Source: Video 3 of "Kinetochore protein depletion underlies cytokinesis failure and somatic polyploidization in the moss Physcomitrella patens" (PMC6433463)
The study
The authors put fluorescent tags on conserved kinetochore proteins (the kinetochore links chromosomes to spindle microtubules) in living moss cells to see where each one goes during the cell cycle, and separately test what the proteins do by knocking them down.

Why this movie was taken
It is part of the localization survey, with no knockdown. CENP-C and CENP-O are homologues of inner kinetochore (CCAN) proteins of animals and yeast. Each was tagged at its C-terminus with Citrine at its own gene; versions tagged at the N-terminus were filmed separately. Top row: CENP-C-Citrine cell; bottom row: CENP-O-Citrine cell. Left: Citrine (green); middle: microtubules, labelled MTs (mCherry-tubulin, magenta); right: merge. Chloroplasts are autofluorescent and also show in green. Protonemal cells, single focal plane, one image every 30 s; the printed clock runs from 00:00 to 29:30 (min:s). Scale bar 10 µm.

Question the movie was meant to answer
Where is each tagged protein in the cell over time, and does its distribution change as the microtubules change?

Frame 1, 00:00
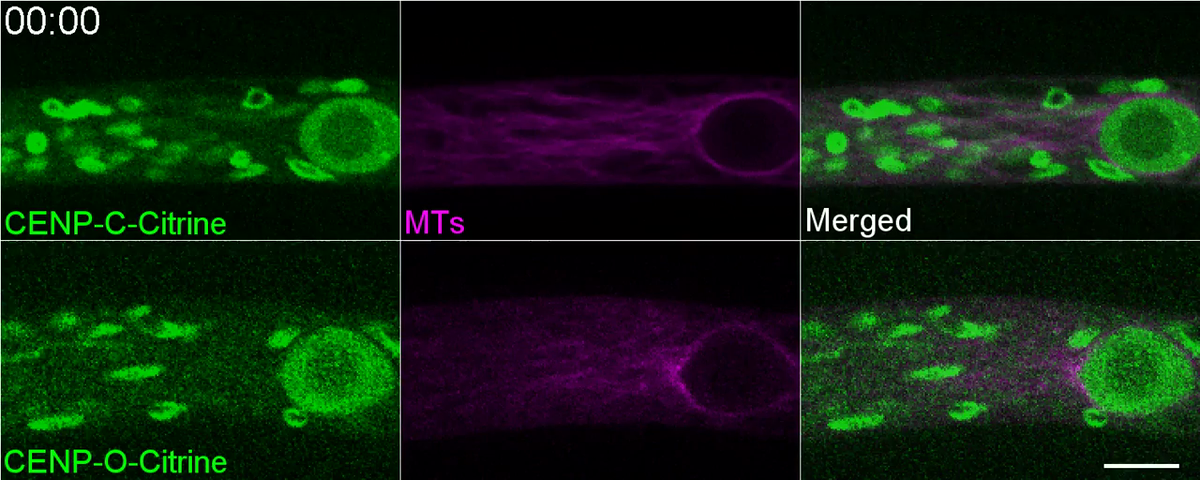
Two moss protonemal cells, one per protein, are in interphase or very early prophase, each with a closed nucleus. In animals and yeast, CENP-C and CENP-O belong to the inner kinetochore: CENP-C bridges centromeric chromatin to the outer, microtubule-binding layer, and CENP-O is a more peripheral CCAN subunit. Plant cells like these lack centrosomes, so spindle microtubules must be organised around the nucleus and chromatin. Filming each protein with tubulin asks whether the moss homologues sit at centromeres, and whether they relocate as the microtubule array changes.

For now, both proteins are mainly nuclear. CENP-C-Citrine fills the nucleoplasm and is weaker in a large central region, probably the nucleolus; one or two brighter patches near its rim could be centromeres, though an overlapping chloroplast could look the same. CENP-O-Citrine is diffuse and grainy, without clear centromeric dots. The separate bright bodies in the cytoplasm are autofluorescent chloroplasts.

Tubulin is excluded from both nuclei, so the envelopes still act as barriers. In the CENP-C cell, microtubules run lengthwise through the cytoplasm and line the nuclear surface; in the CENP-O cell they concentrate against one side of the nucleus. Such perinuclear enrichment could precede spindle assembly, but neither cell has a spindle yet.

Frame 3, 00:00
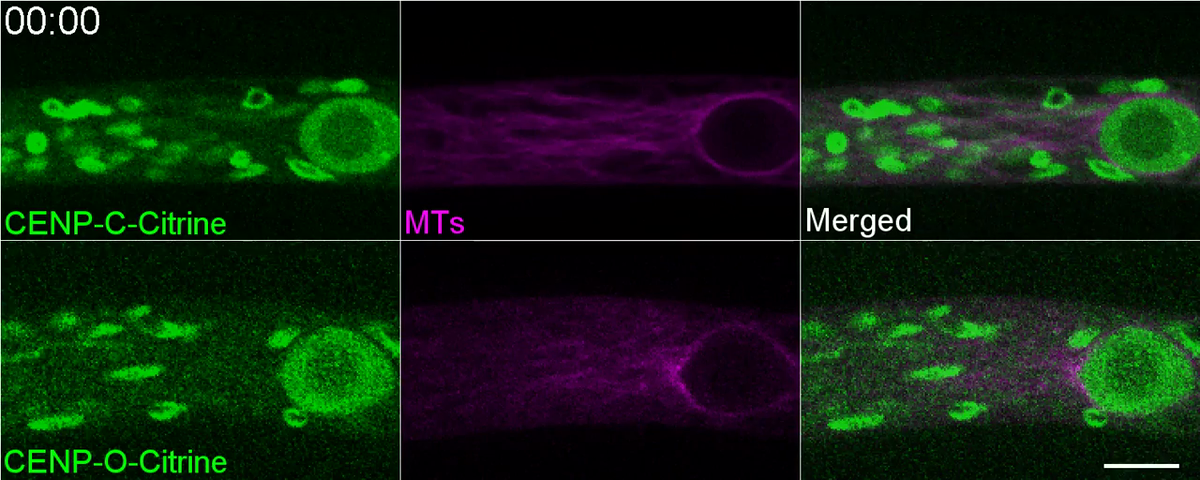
Neither cell has moved on: the printed clock still reads 00:00, so this is the same time point shown again and no biological time has passed. CENP-C and CENP-O are still mainly nuclear, the envelopes still keep tubulin out, and the microtubules still run through the cytoplasm and along the nuclear surface, without a spindle.

The unchanged view therefore cannot show that either protein is stably placed. In particular, the brighter patch near the edge of the CENP-C nucleus appears again, but that is not independent evidence for a centromere. A centromeric pool should stay with the chromosomes once the envelope opens and they move, whereas a chloroplast lying over the nucleus should not.

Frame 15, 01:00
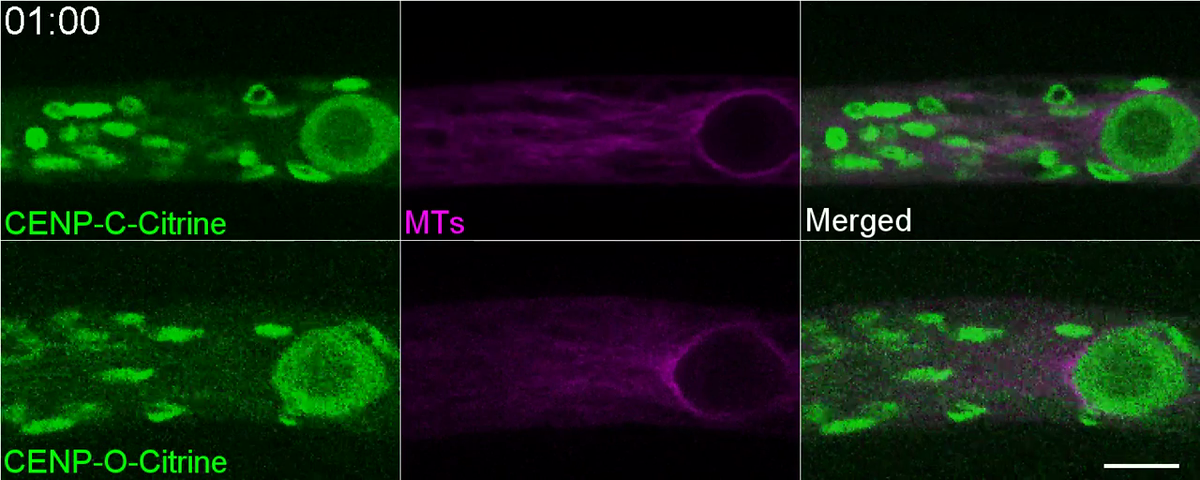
Both cells remain before nuclear envelope breakdown, and over this first real minute neither protein leaves the nucleoplasm. CENP-C and CENP-O still surround a weaker, rounded centre, which fits a persisting nucleolus; its presence alone does not tell how close the cells are to mitosis. CENP-C also keeps a few brighter dots outside that centre, one of them beside it at nearly the same place at three successive time points. They are candidate centromeres standing just above the free nuclear protein. CENP-O shows only graininess, with no spot that recurs.

Tubulin stays outside both nuclei. In the CENP-O cell it still gathers on one side of the envelope. In moss caulonemal tip cells, a microtubule cap forms on the tip-facing side of the nucleus in prophase [PMC9072379], so this may be such a cap, although it has not visibly grown.

The CENP-O nucleus has already moved about 0.8–0.9 µm toward the cap, while the CENP-C nucleus has hardly moved. Several chloroplasts shift and turn. In Physcomitrella they travel on both microtubules and actin, so this is probably ordinary organelle transport, not kinetochore protein redistribution.

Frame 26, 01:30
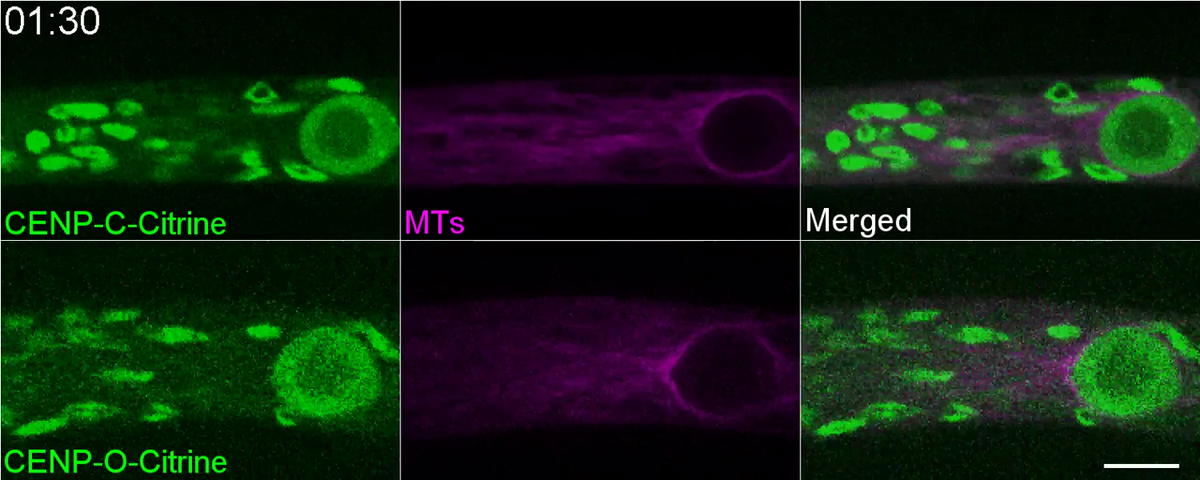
Both cells stay before nuclear envelope breakdown, and neither kinetochore protein relocates during this 30 s step. CENP-C and CENP-O still fill the nucleoplasm around a weaker, nucleolus-like centre. The CENP-C dot beside that centre is present again in almost the same place, which favours a chromatin-bound spot over noise; CENP-O has no recurring dot. Because tubulin remains outside both nuclei, spindle microtubules cannot yet have reached the chromosomes, so this interval does not test whether either protein responds to microtubule attachment.

In the CENP-O cell, microtubules still converge on one side of the nucleus, and a thin layer follows the rest of the envelope. The cap has not grown beyond frame-to-frame variation. It could be an early step in organising a spindle without centrosomes, or simply an interphase array anchored at the nuclear surface; only its later behaviour can separate these.

The CENP-O nucleus edges a little farther toward this cap, by a few tenths of a micrometre, while the CENP-C nucleus stays put. Chloroplasts keep shifting and turning in both cells without any visible change in the kinetochore proteins.

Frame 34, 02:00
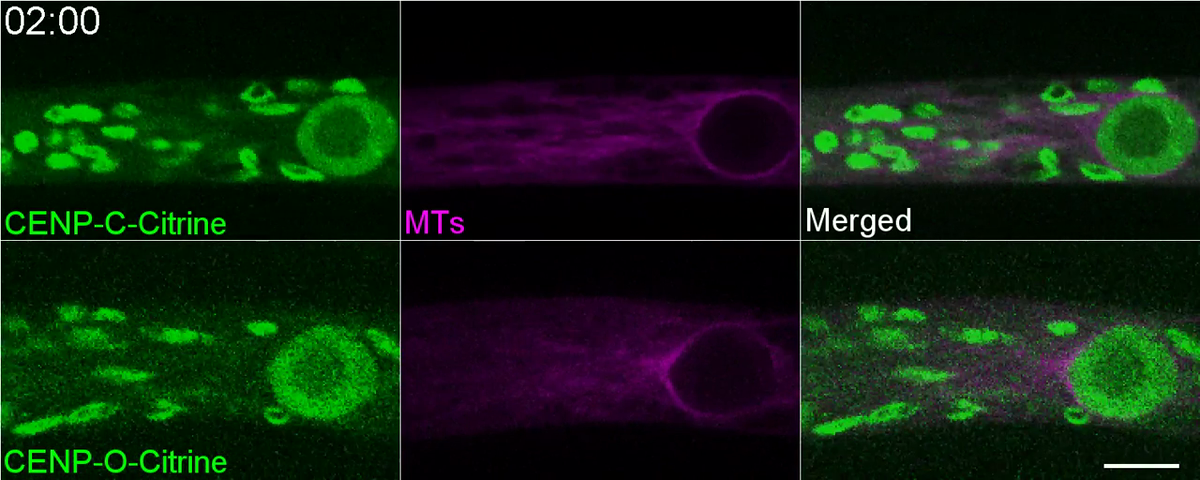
Both cells stay before nuclear envelope breakdown, and CENP-C and CENP-O keep their distribution: spread through the nucleoplasm and weaker over the nucleolus-like centre. The CENP-C dot beside that centre persists, still the best candidate for a centromere; CENP-O has none. Tubulin is still kept out of both nuclei, so the chromosomes remain isolated from cytoplasmic microtubules.

In the CENP-O cell, the envelope is drawn to a blunt point where the microtubules converge, about 1 µm beyond a circle, as it has been since the movie began. The nucleus has moved roughly 1.3 µm toward that side over these two minutes, and the CENP-C nucleus now starts to follow its own microtubule-rich side by about 0.3 µm. Microtubules and motors anchored at the envelope could be pulling on both, but a lasting shape does not report force, so pulling is only a guess. The microtubule focus itself has not clearly grown, and no second one is visible on the opposite side, so there is still no sign of a bipolar spindle forming.

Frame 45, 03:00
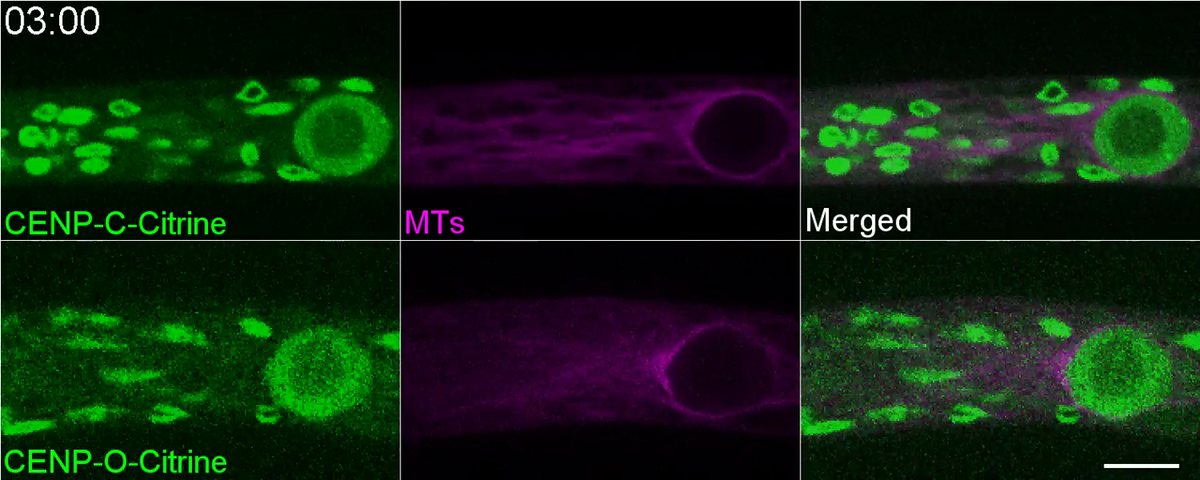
Both cells still hold their envelopes closed, and neither kinetochore protein has changed compartment: CENP-C and CENP-O remain spread through the nucleoplasm around a weaker nucleolus-like centre, while tubulin stays outside. The few CENP-C dots keep their places within the nucleus, so they probably ride on chromatin; CENP-O shows none.

Each nucleus has edged roughly half a micrometre toward its microtubule-rich side over this minute. Some chloroplasts in the CENP-O cell move the opposite way, so simple sample drift is not the whole explanation. Microtubule motors probably help position the nucleus, as known in moss protonemata, but actin or cytoplasmic flow could contribute.

The CENP-O envelope keeps its taper toward the microtubule focus, within measurement error of its earlier shape. The taper is thus a steady feature of this nucleus and says little about moment-to-moment pulling. Microtubules still fan from the focus into the cytoplasm, without an opposing focus or spindle.

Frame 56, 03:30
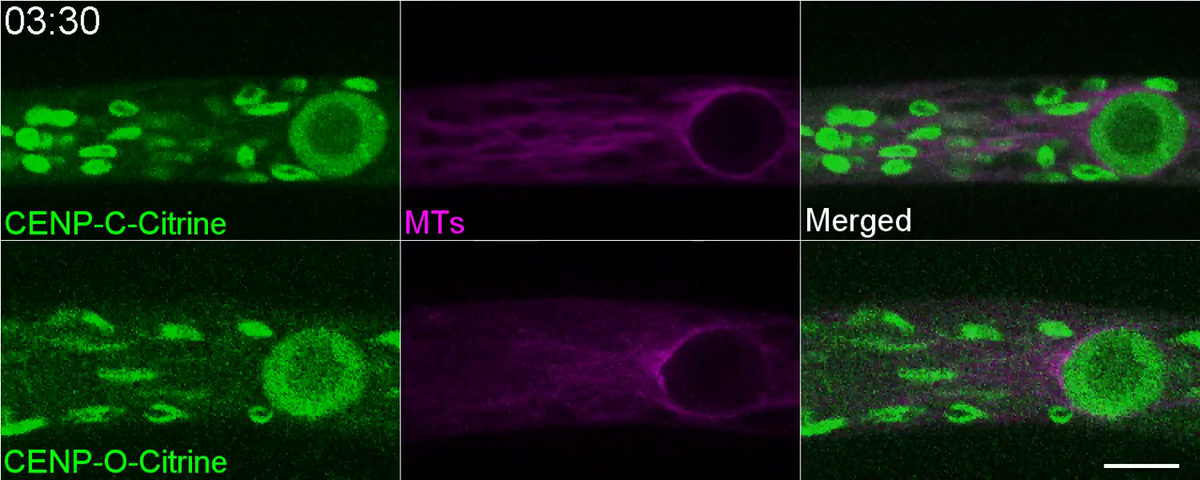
Both cells are still before envelope breakdown, and each nucleus keeps creeping toward its microtubule-rich side, by about half a micrometre or less in this step. Some nearby chloroplasts stay put or move the other way, so the nuclei are probably being moved within the cell rather than carried by sample drift.

In the CENP-O cell, the envelope still tapers toward the microtubule focus, no more and no less than before. A steady taper together with movement in that direction fits motors pulling on the envelope, but it fits a nucleus simply moulded by its microtubule cap equally well. There is still no opposing focus or spindle.

CENP-C and CENP-O travel with their nuclei, spread around the nucleolus-like centre. The small CENP-C dots near this centre move with the nucleus too, as chromatin-bound protein should. Nuclear movement and the microtubules outside the envelope therefore have no visible effect on the distribution of either protein within the nucleus.

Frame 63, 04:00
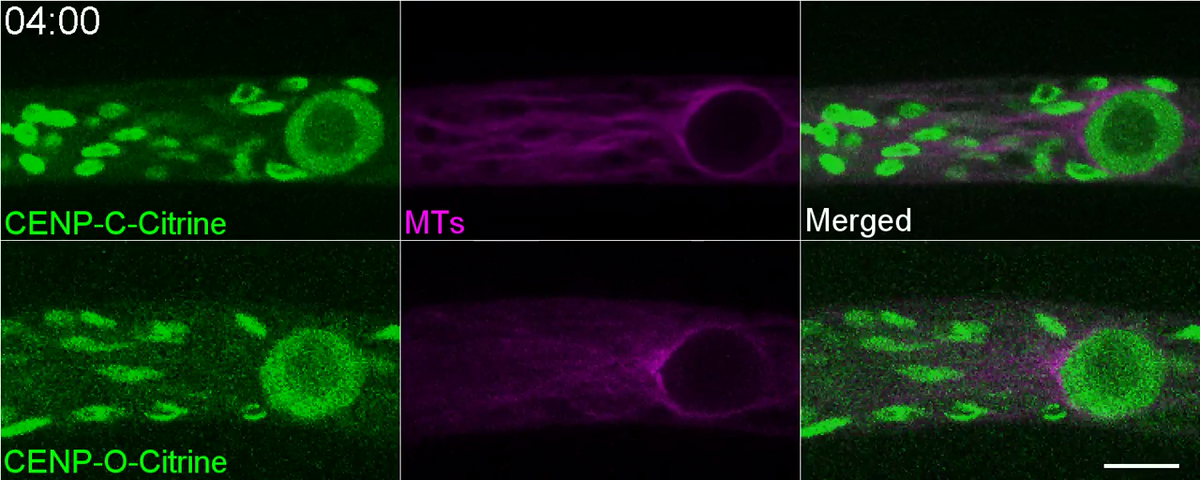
Both cells stay before envelope breakdown, and each nucleus takes another small step toward its microtubule-rich side, about 0.6 µm in the CENP-C cell and only 0.2 µm in the CENP-O cell. The CENP-O envelope still tapers to the point where microtubules converge, unchanged although the nucleus has slowed, so the taper is a poor gauge of how hard it is being pulled. Motors anchored at the envelope, microtubule growth pushing from the far side, or both could drive the movement; tubulin alone cannot separate them.

Chloroplasts move individually: in the CENP-C cell some travel the same way as the nucleus, while in the CENP-O cell one below the upper row moves toward the nucleus. Bulk flow alone therefore does not explain the motion.

CENP-C and CENP-O remain nucleoplasmic around the nucleolus-like centre. Two CENP-C dots are distinct near this centre, on the side away from the microtubules, so they are not enriched beneath the cap; CENP-O has no clear dots. Tubulin stays outside, and no opposing focus has formed.

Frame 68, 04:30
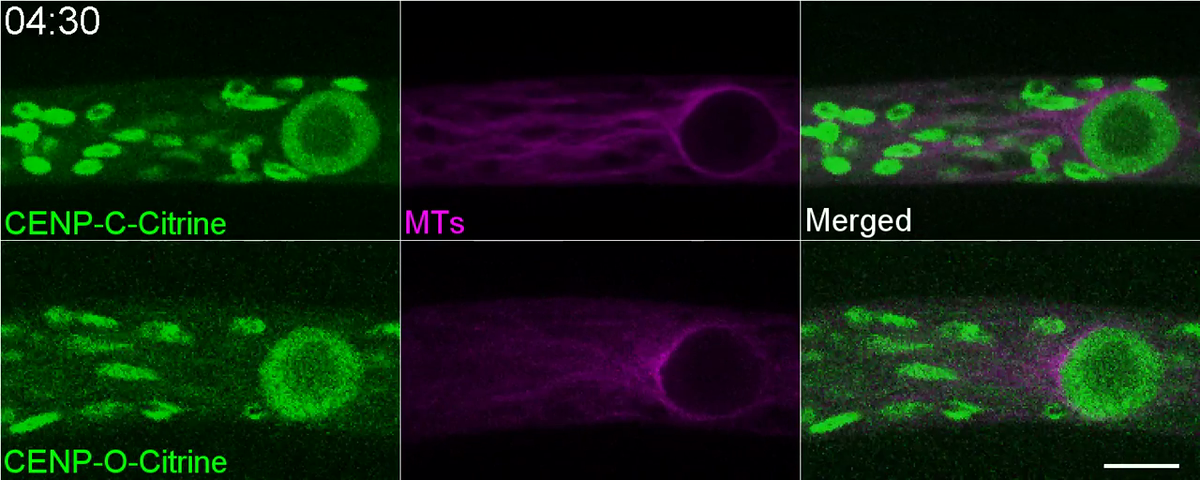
Both cells remain before envelope breakdown, but their nuclei move at different speeds. The CENP-C nucleus continues toward its microtubule-rich side, by about 0.6 µm, while the CENP-O nucleus creeps only about 0.1–0.2 µm, as slowly as in the step before. The CENP-O envelope keeps its blunt taper, and strands still fan from its cap into the cytoplasm. The two speeds could reflect how many microtubules or motors engage each nucleus, but nothing here measures that, and no second pole has appeared.

CENP-C and CENP-O stay nucleoplasmic around the nucleolus-like centre. The CENP-C dot beside this centre is now among the brightest points in the nucleoplasm and keeps its place while the nucleus travels, so a chloroplast lying over the nucleus is an unlikely source. CENP-O shows no such dot, and its distribution does not change beneath the cap, which still lies outside the envelope.

Chloroplasts in the CENP-O cell move both toward and away from the nucleus, so organelle transport continues while the nucleus slows.

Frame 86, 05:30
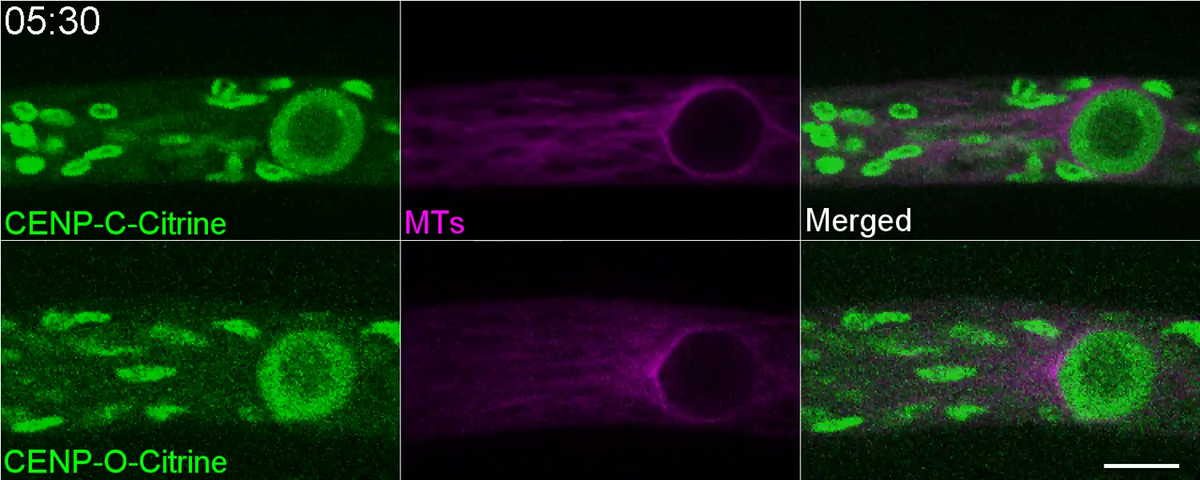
The CENP-C nucleus is now moving faster toward its microtubule-rich side, covering about 1.6 µm over this minute, its fastest so far. Chloroplasts touching its leading side go along, one at its rear moves the opposite way, and more distant ones stay nearly fixed, so this is transport within the cell. Longitudinal microtubules meet the envelope at the front, where tubulin has brightened, and a strand runs off the rear. Motors probably tow the nucleus along these tracks, though pushing from behind could add to it.

The CENP-O nucleus advances about 0.5 µm in the same minute. Its tapered tip is unchanged, while its microtubule cap grows brighter relative to the cytoplasm, as expected if microtubules are being gathered there before spindle assembly.

The CENP-C dot beside the nucleolus-like centre stands out more clearly and has kept nearly the same place within the moving nucleus since the first frames, turning only slightly around the centre. It is a good candidate centromere, though one dot cannot settle it. CENP-O remains diffuse, and both nuclei still exclude tubulin, so neither has entered spindle assembly.

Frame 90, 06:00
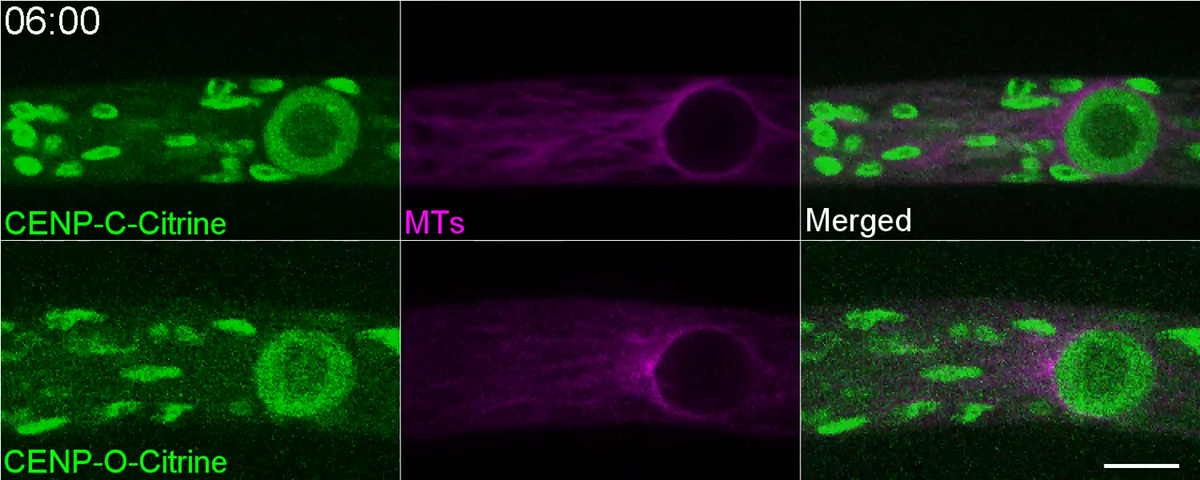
The CENP-C nucleus keeps travelling toward its microtubule-rich side at an unchanged pace, covering roughly 0.7 µm in 30 s. Chloroplasts against its front and flanks move with it, while a small one ahead moves toward it, so neighbouring organelles still run both ways. The microtubule strand behind the nucleus is still there, so microtubules touch both ends and the movement alone cannot tell pulling from pushing.

The CENP-C spot beside the nucleolus-like centre persists and keeps nearly the same place within the moving nucleus. That makes an overlying chloroplast unlikely and a chromatin-bound, perhaps centromeric, pool more plausible.

The CENP-O nucleus advances too, by about half a micrometre, with its cap still brighter than it was two minutes ago. A growing cap on the side toward which the nucleus moves matches the prophase array described in moss caulonemal cells [PMC9072379], so this cell is probably in prophase. CENP-O stays diffuse around its weaker centre. Both nuclei still exclude tubulin.

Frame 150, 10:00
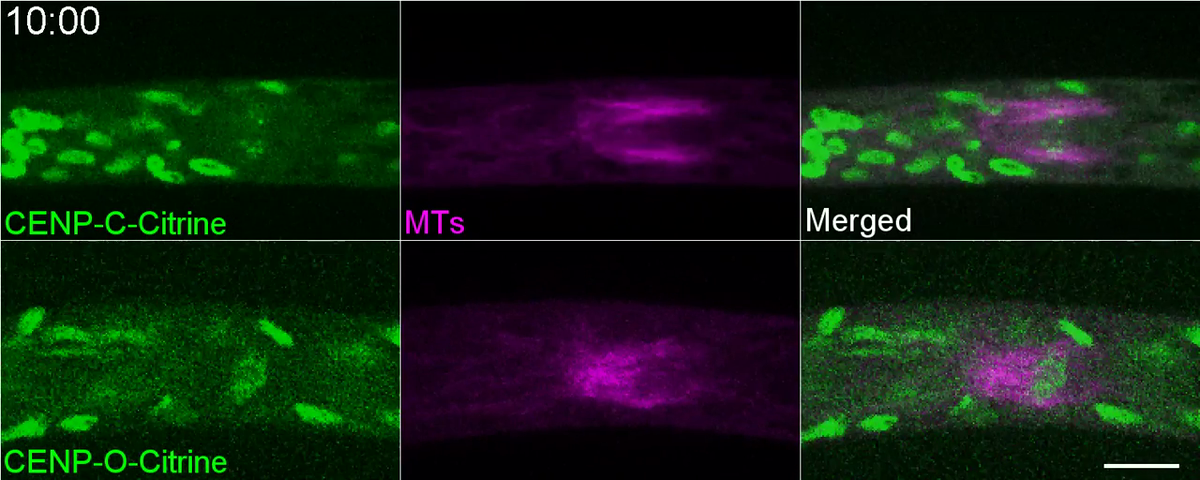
Both cells enter mitosis: their nuclear envelopes open, microtubules build spindles, and the chromosomes shift toward the former cap side. In the CENP-C cell, between 07:00 and 08:30, tubulin seeps in while the free nuclear CENP-C pool drains; a darker, nucleolus-like body briefly outlasts it. By 09:00 small CENP-C dots remain, and by 10:00 several lie between thick microtubule bundles, about 5 µm closer to the cap side than the nuclear centre was at 07:30. This supports the candidate seen earlier: CENP-C probably stays bound at centromeres, previously masked by the free pool.

The CENP-O cell opens about a minute later. Its nucleus dims and admits tubulin by 08:30, and by 09:00 CENP-O is dispersed and the one-sided microtubule focus has become an aster, then a dense, lopsided spindle. The cap was therefore an early organising site, at least here; in moss, microtubules from the prophase nuclear surface are a major source of the early spindle [PMC5371999]. From 09:30 a grainy oval CENP-O patch gathers at the open end of this spindle, about 6 µm nearer the cap side than the nucleus was. It probably marks the chromosomes, though a blurred chloroplast could look alike. No separate CENP-O dots are resolved.

